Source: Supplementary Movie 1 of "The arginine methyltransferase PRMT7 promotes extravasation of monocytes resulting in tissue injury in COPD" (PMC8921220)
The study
The authors use patient samples, mouse models and cultured cells to study PRMT7 in monocytes and macrophages. In one part they test whether substances released by macrophages affect the survival of lung alveolar epithelial type 2 (AT2) cells.

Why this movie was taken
It is one of four live-imaging conditions. The cells are MLE12, a mouse AT2 cell line, given conditioned medium from RAW264.7 mouse macrophages polarized to a pro-inflammatory state with IFNγ + LPS. The companion movies use RSL3 (a GPX4 inhibitor), medium from anti-inflammatory (IL4-treated) macrophages, or medium from control macrophages. Propidium iodide (PI, shown orange) is in the medium; it stains the nucleic acids of cells whose membrane is no longer intact and is used to count dead cells. Cells that exclude PI are not visible. Single panel, widefield fluorescence, 20x air objective, over 24 h; frame interval not stated, no printed clock or scale bar. A caption naming the treatment appears over the opening.

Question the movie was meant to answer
Do AT2 cells take up PI in this medium over 24 h, and if so, when and in how many cells?

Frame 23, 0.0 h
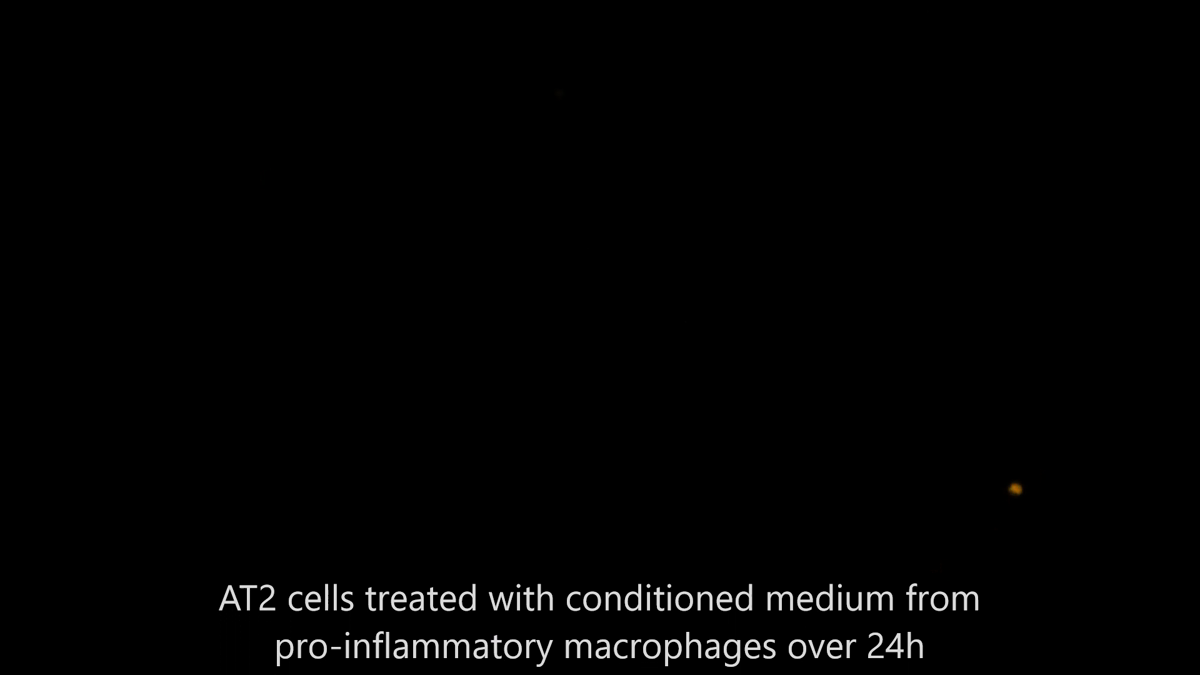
Alveolar type 2 cells make surfactant and act as progenitors for the gas-exchanging epithelium, so their loss compromises both the lung lining and its repair. Here MLE12 cells stand in for them, bathed in whatever IFNγ + LPS-activated macrophages released. From other work, such macrophages secrete TNF, IL-1β, IL-6 and nitric oxide, and the medium may also carry leftover IFNγ and LPS. The experiment asks whether this mixture kills epithelial cells without any macrophage contact. The RSL3 companion supplies a ferroptotic reference, in which blocking GPX4 lets lipid peroxides build up until the membrane fails.

A living cell's intact plasma membrane keeps PI out; once it ruptures, PI enters, binds DNA and RNA and fluoresces strongly. PI therefore marks a late, lytic step, and alone cannot separate ferroptosis from necroptosis, pyroptosis or apoptosis followed by secondary necrosis.

At the start, nearly all the cells in the field presumably still exclude PI: just one compact, nucleus-like body is clearly stained, with a barely detectable speck elsewhere, and the enlarged area is empty. That single dead cell probably reflects culture or handling losses, as the medium has had little time to act. Because living cells are invisible, darkness fits a healthy layer but gives no total cell number.

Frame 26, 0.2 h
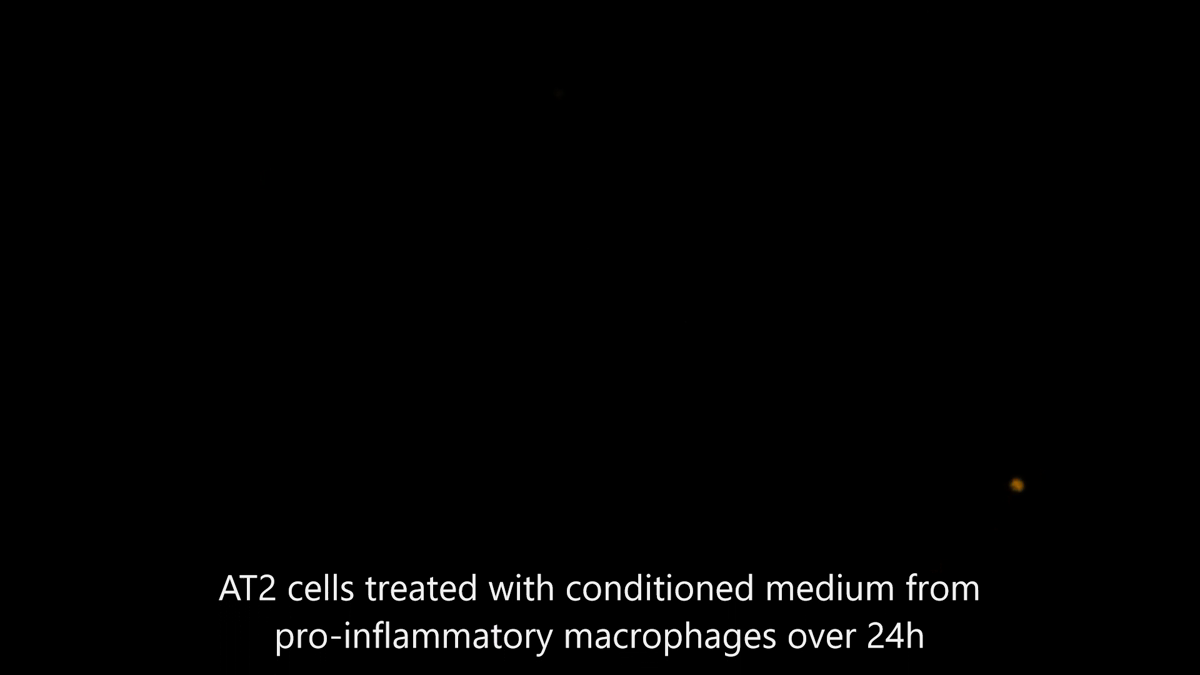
The AT2 cells show no new membrane failure in these first minutes: the single PI-stained cell is still the only clear one, and no other nucleus has begun to take up the dye. The medium is therefore not lysing the visible area outright, as a detergent-like or strongly pore-forming component might.

That says little about slower injury. In other epithelial cells, TNF and IFNγ bind their receptors and activate NF-κB and STAT1 within minutes, but death that depends on new gene expression, nitric oxide build-up or lipid peroxidation usually takes hours, and PI would miss all of those earlier steps.

The dead cell keeps its compact stain and shifts very slightly while the faint speck barely moves, so it is probably a rounded, loosely attached corpse. It remains the baseline against which later deaths should be counted.

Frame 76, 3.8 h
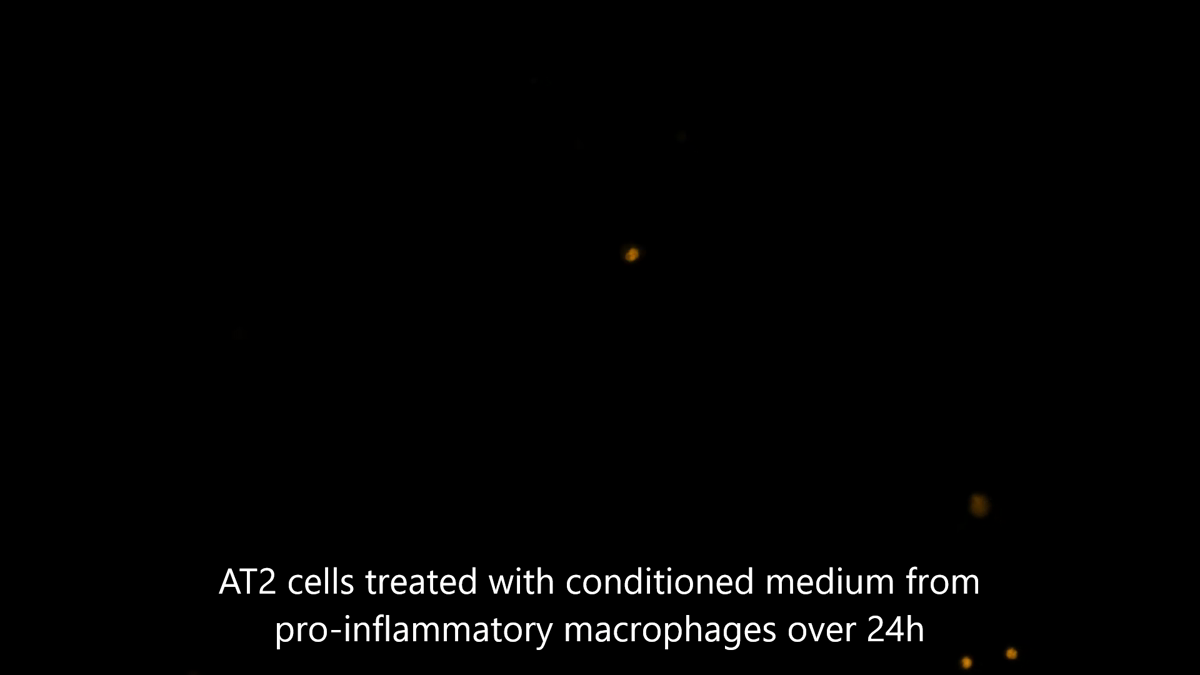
A few AT2 cells have now lost their membrane barrier, the first new PI uptake in this medium. The clearly stained count stays at one until about 2.5 h. One compact nucleus near the field's edge is partly stained at 2.7 h and fully by 2.9 h, another beside it follows at about 3.3 h, and a third near mid-field by 3.8 h, making four. The mid-field nucleus carries a faint trace from about 3.1 h, then jumps to strong stain within a single 0.2 h step, as expected when a leaking membrane finally gives way and PI floods onto nucleic acid. The first edge nucleus brightens almost in place, so it probably ruptured there; the second lies close enough to the border to have drifted in.

A delay of hours fits signalling, nitric oxide or oxidative damage building to a threshold, but this is a guess. Three events are too few to separate from background turnover: the companion field in control-macrophage medium also holds one stained cell by now.

The original corpse drifts, broadens and dims while the newer nuclei stay sharp, but its total PI signal hardly changes, so it is probably lifting out of focus or swelling, not losing nucleic acid or recovering. Elsewhere, cells still exclude PI, though earlier injury would be invisible.

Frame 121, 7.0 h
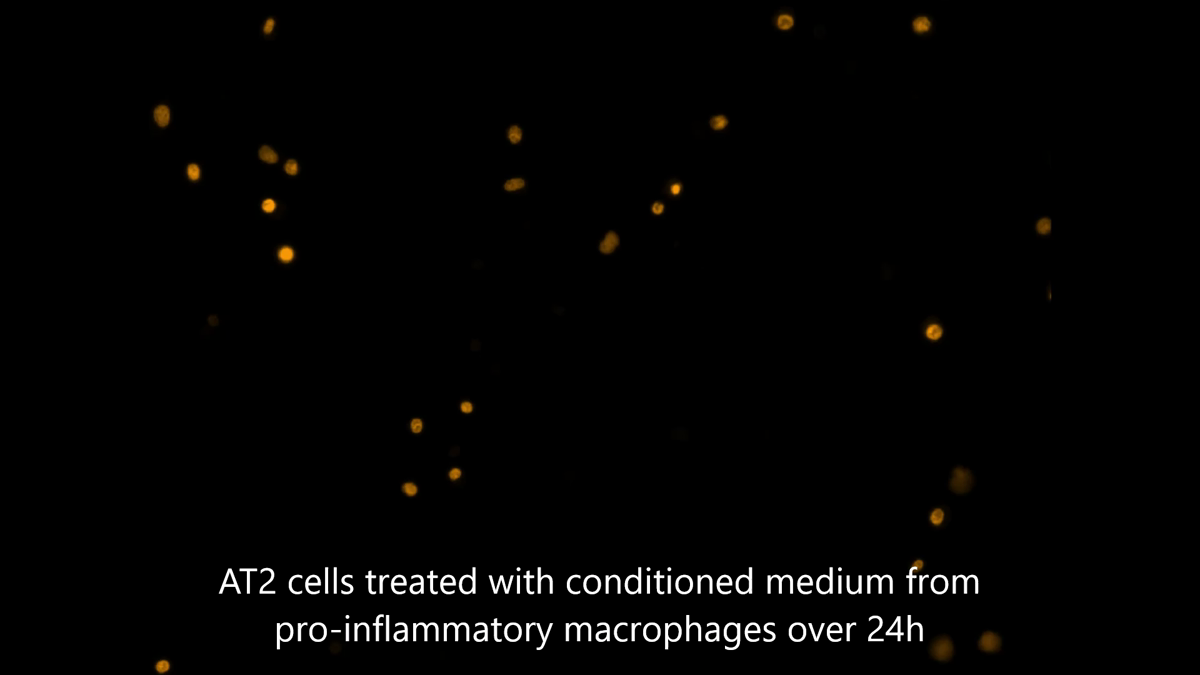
The AT2 cells have entered a phase of accelerating membrane failure. Clearly PI-stained nuclei stay at four until 4.3 h, then rise to about nine by 5.4 h, 15 by 5.9 h and 27 by 7.0 h. At this time the companion field in control-macrophage medium still holds a single stained body and the IL4 field about five, so the activated medium probably drives most of these deaths, although each condition is one field. The RSL3 field rises over the same hours, to more than 50. A lag followed by this rise fits damage reaching a lethal threshold in many cells at similar times.

Several nuclei carry a trace of signal about half an hour before they stain strongly, probably a small leak before full rupture. Other faint nuclei may be next, but one has stayed faint since 3.8 h.

Some nuclei are small, round and intense, while others are oval and mottled. That mixture does not identify one death pathway. Deaths cluster loosely but also start far apart, so no spreading wave is evident. The three nuclei that ruptured by 3.8 h now cover two to four times their first area and are dimmer at the peak, yet their total stain has risen by about half. They are therefore swelling as their chromatin opens to PI, with no sign of nucleic acid loss.

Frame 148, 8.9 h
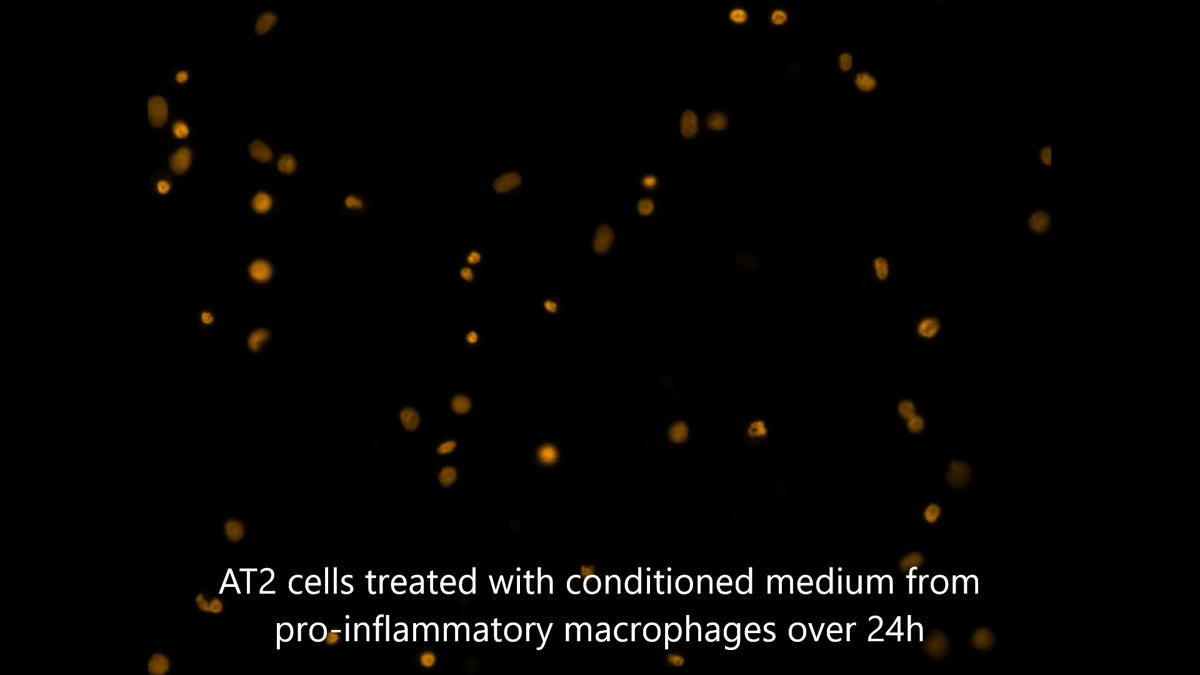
The AT2 cells keep losing membrane integrity across the field: PI-stained nuclei nearly double, from about 27 to about 50. Most of that rise comes in the first hour, when the count climbs to about 45; it then adds only about six by 8.9 h. Failure was therefore fastest around 6.5 to 8 h and is already slowing. Scattered onset between long-stained neighbours fits cells crossing a lethal threshold individually, with no front passing from cell to cell.

Most of the faint nuclei seen at 7.0 h have now stained strongly, some by 7.2 h and others only by about 8.2 h. The partial-leak stage therefore does predict rupture, but its length varies widely: the nucleus that had been faint since about 3.8 h ruptures only between 7.0 and 7.4 h. Its length may reflect membrane repair, which in ferroptotic cells can delay death (PMC8167089), or slow pore growth; PI cannot distinguish them.

Already stained nuclei broaden and soften, again consistent with swelling or lifting. Some corpses shift, and a few leave view, while some nuclei that appear fully stained may have drifted in, so the count only approximates cumulative deaths.

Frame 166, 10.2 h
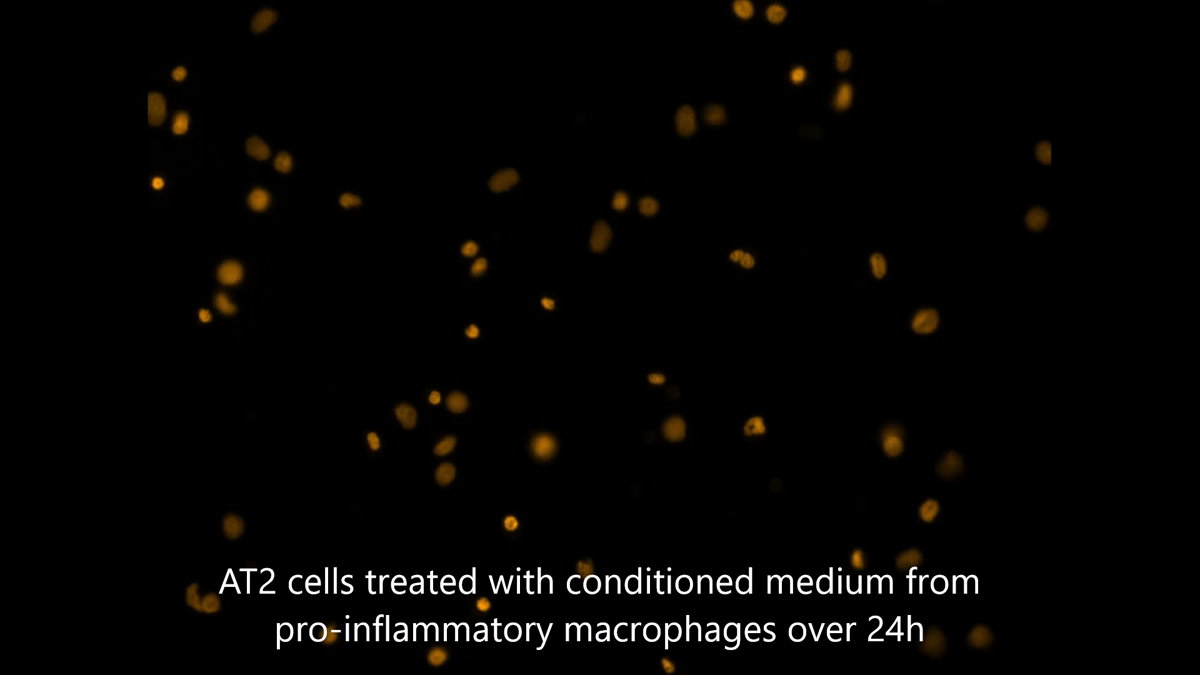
The AT2 cells are still losing membrane integrity, at the slower pace reached since about 8 h. About eight nuclei newly stain with PI while two stained corpses disappear, taking the visible count from about 50 to about 59. Roughly six or seven deaths per hour is about half the average of the previous interval and well below its early surge. The most susceptible cells may already be dead, or the toxic factors may be weakening, but a short spell like this could also dip by chance.

Most of the new deaths come by about 9.5 h. At least four follow a faint-leak stage, including a two-lobed nucleus that stays dim until 9.5 h and stains strongly by 9.7 h. By contrast, one cell among older corpses goes from no clear signal to strong stain within about 0.2 h, and another faint nucleus stays dim throughout. Membrane failure therefore probably ranges from slow leak to abrupt rupture.

Several corpses shift and blur, consistent with loosened adhesion. The new deaths remain scattered, again with no spreading front.

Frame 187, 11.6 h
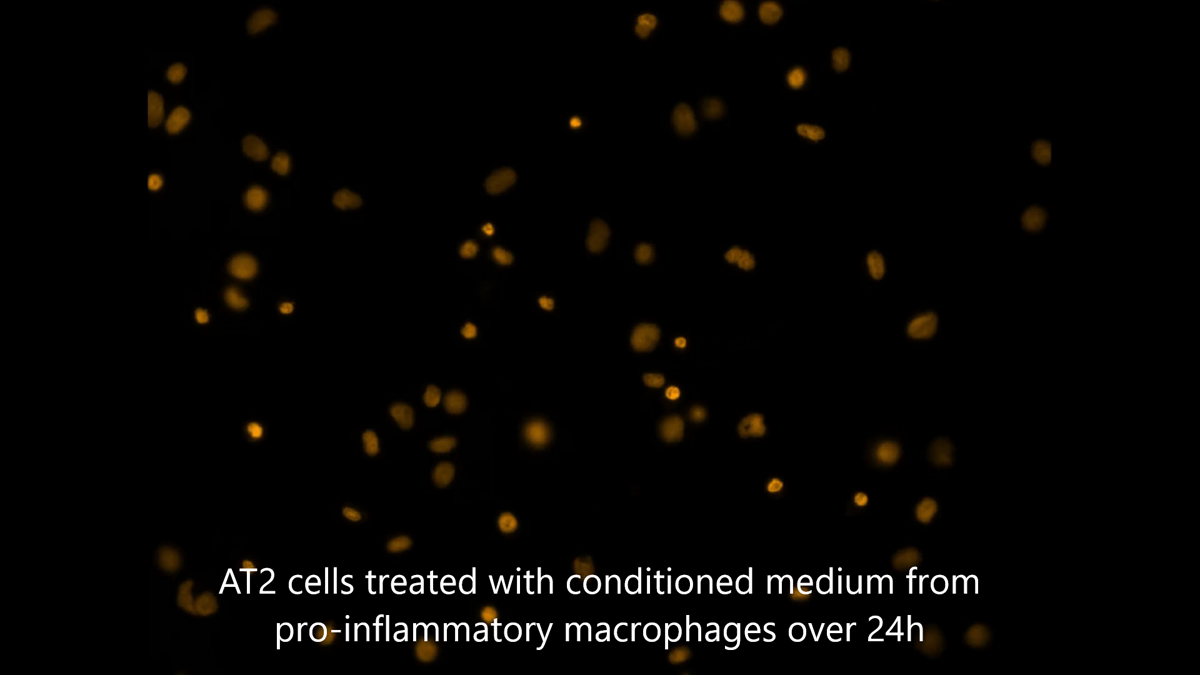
The AT2 cells keep losing membrane integrity, and the slower spell gives way to a second burst. About 11 nuclei newly stain with PI, bringing the visible count to roughly 70. Only about three appear by 10.9 h, but most of the rest follow by 11.6 h, briefly near 12 per hour. Susceptible cells and toxic factors are therefore not yet exhausted; a less sensitive group of cells reaching its threshold later, or chance, could explain the timing.

At least five of these nuclei were already faint at 10.2 h, strengthening the leak-before-rupture sequence, while about three stain between 11.0 and 11.4 h without a clear precursor. Most start small and bright, and several recent ones then broaden and dim. The size differences I noted at 7.0 h may thus partly reflect time since rupture, although one new nucleus is elongated and mottled from the start.

Three stained corpses now travel far across the field, two after about 10.7 h, so they have probably lost adhesion and are carried by the medium. These relocations are not new deaths.

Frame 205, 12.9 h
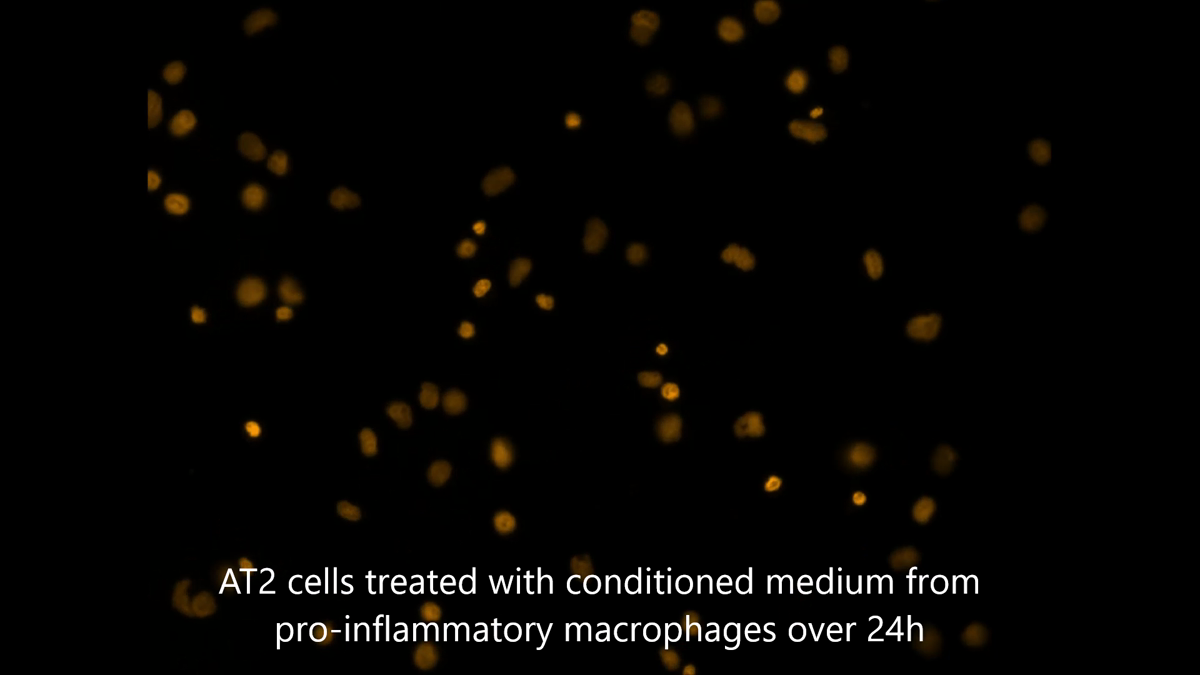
New membrane failure among the AT2 cells has slowed to perhaps three to five events in 1.3 h, while detachment of dead cells has become prominent. The clearest new death is a compact nucleus beside older corpses that stains by 11.9 h, with at most a trace beforehand. A small elongated body next to a stained nucleus follows by 12.5 h and a faint nucleus by 12.7 h. A ring-like nucleus may be a resettled corpse instead.

At least four stained cells travel in broadly the same direction, as expected if loosened corpses are carried by moving medium. At least three leave view, and one large nucleus that was stationary until about 12.1 h comes to rest far away. The visible count therefore stays just above 70 and increasingly underestimates cumulative death.

The 11 h burst has thus not continued. Susceptible cells may be running out or the toxic factors weakening, but the unseen survivors leave this unresolved.

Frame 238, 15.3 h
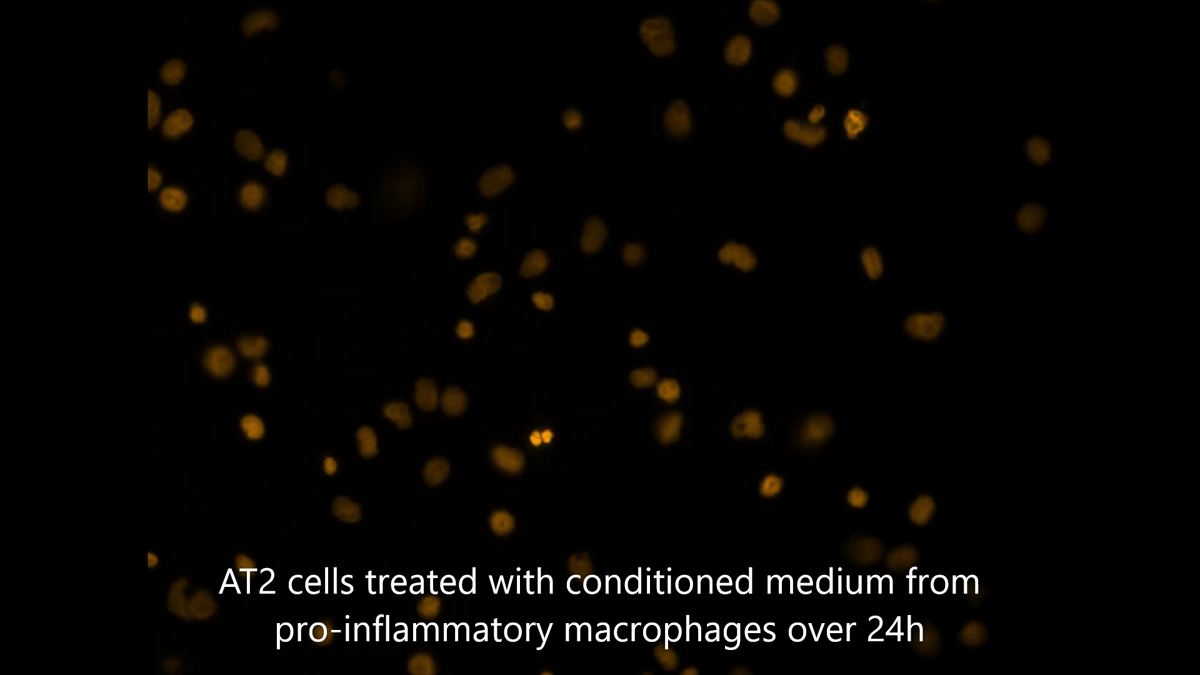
New membrane failure among the AT2 cells has fallen to a trickle: only about three or four nuclei newly stain with PI in 2.4 h, far fewer than in either earlier burst. This sustained decline makes chance an unlikely explanation, but depletion of susceptible cells, survivor adaptation and fading toxic factors all still fit.

Two compact bodies side by side stain abruptly between 14.5 and 14.9 h, after at most a trace. They could be a fragmented apoptotic nucleus that lysed secondarily, or a binucleate or recently divided cell. A small nucleus follows by 15.3 h; another small one appears at the field's edge by 13.3 h and may have drifted in. An irregular, very bright nucleus is seen from 15.1 h but has already shifted by several nuclear widths at 15.3 h, so it is probably a loose corpse carried in, not a new death.

Already dead cells keep changing. One compact nucleus expands into a large, mottled oval by about 14.1 h while staying in focus, so nuclear swelling, probably with chromatin loosening, explains at least some of the broadening and dimming. Three neighbouring corpses shift together, and several faint ones disappear, so the visible count stays almost level even though deaths continue.

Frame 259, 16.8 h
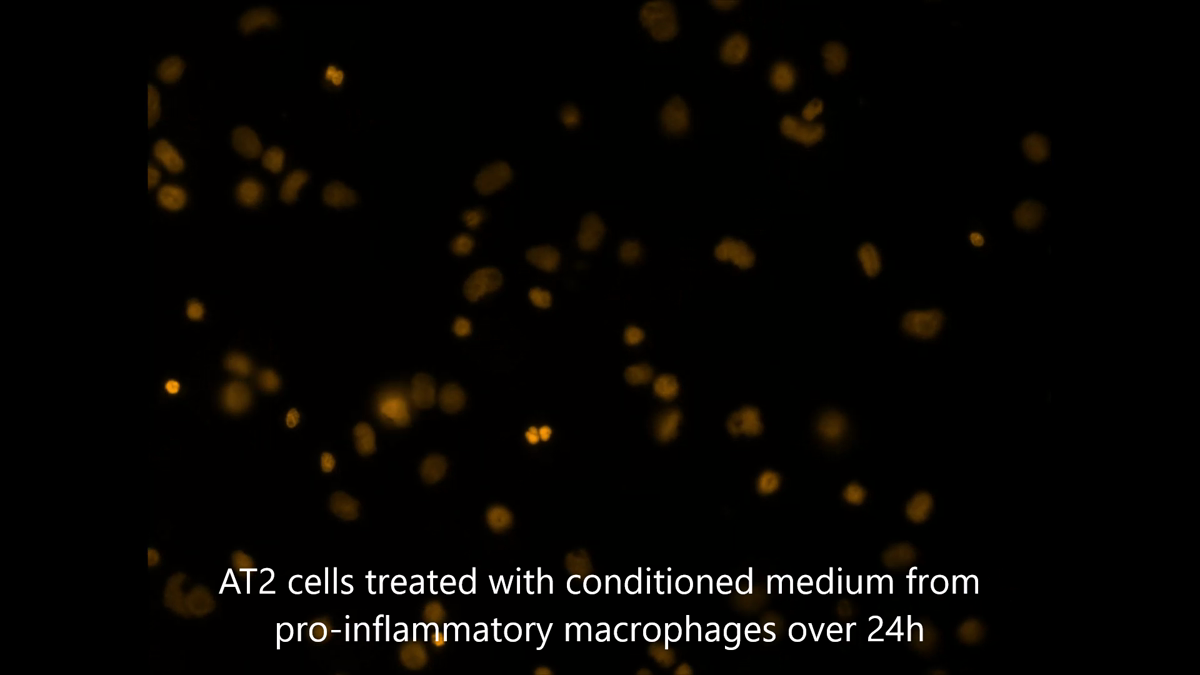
The AT2 cells keep dying at a low rate: about five small nuclei newly stain with PI in 1.5 h, slightly faster than the previous trickle but far below the earlier peak. Two appear by about 16.0 h, one after a faint trace, and others follow by 16.3 and 16.5 h. Among the latest is a two-lobed nucleus, strong by 16.5 h, that had held a slowly rising faint signal since before 15.3 h, so partial leakage can precede rupture by well over an hour.

These late nuclei are mostly compact or lobed, as expected if chromatin condensed before lysis. That would fit apoptosis with secondary necrosis, but it is a guess, since earlier deaths also often looked compact at first.

Dead cells continue to lose adhesion. The irregular bright nucleus that drifted into view earlier crosses most of the field in about 1.5 h, shifting between images, and by 16.8 h probably comes to overlie an older corpse. At that speed it is carried by the medium, not crawling. At least two other corpses move off and disappear, while one settles among older ones.

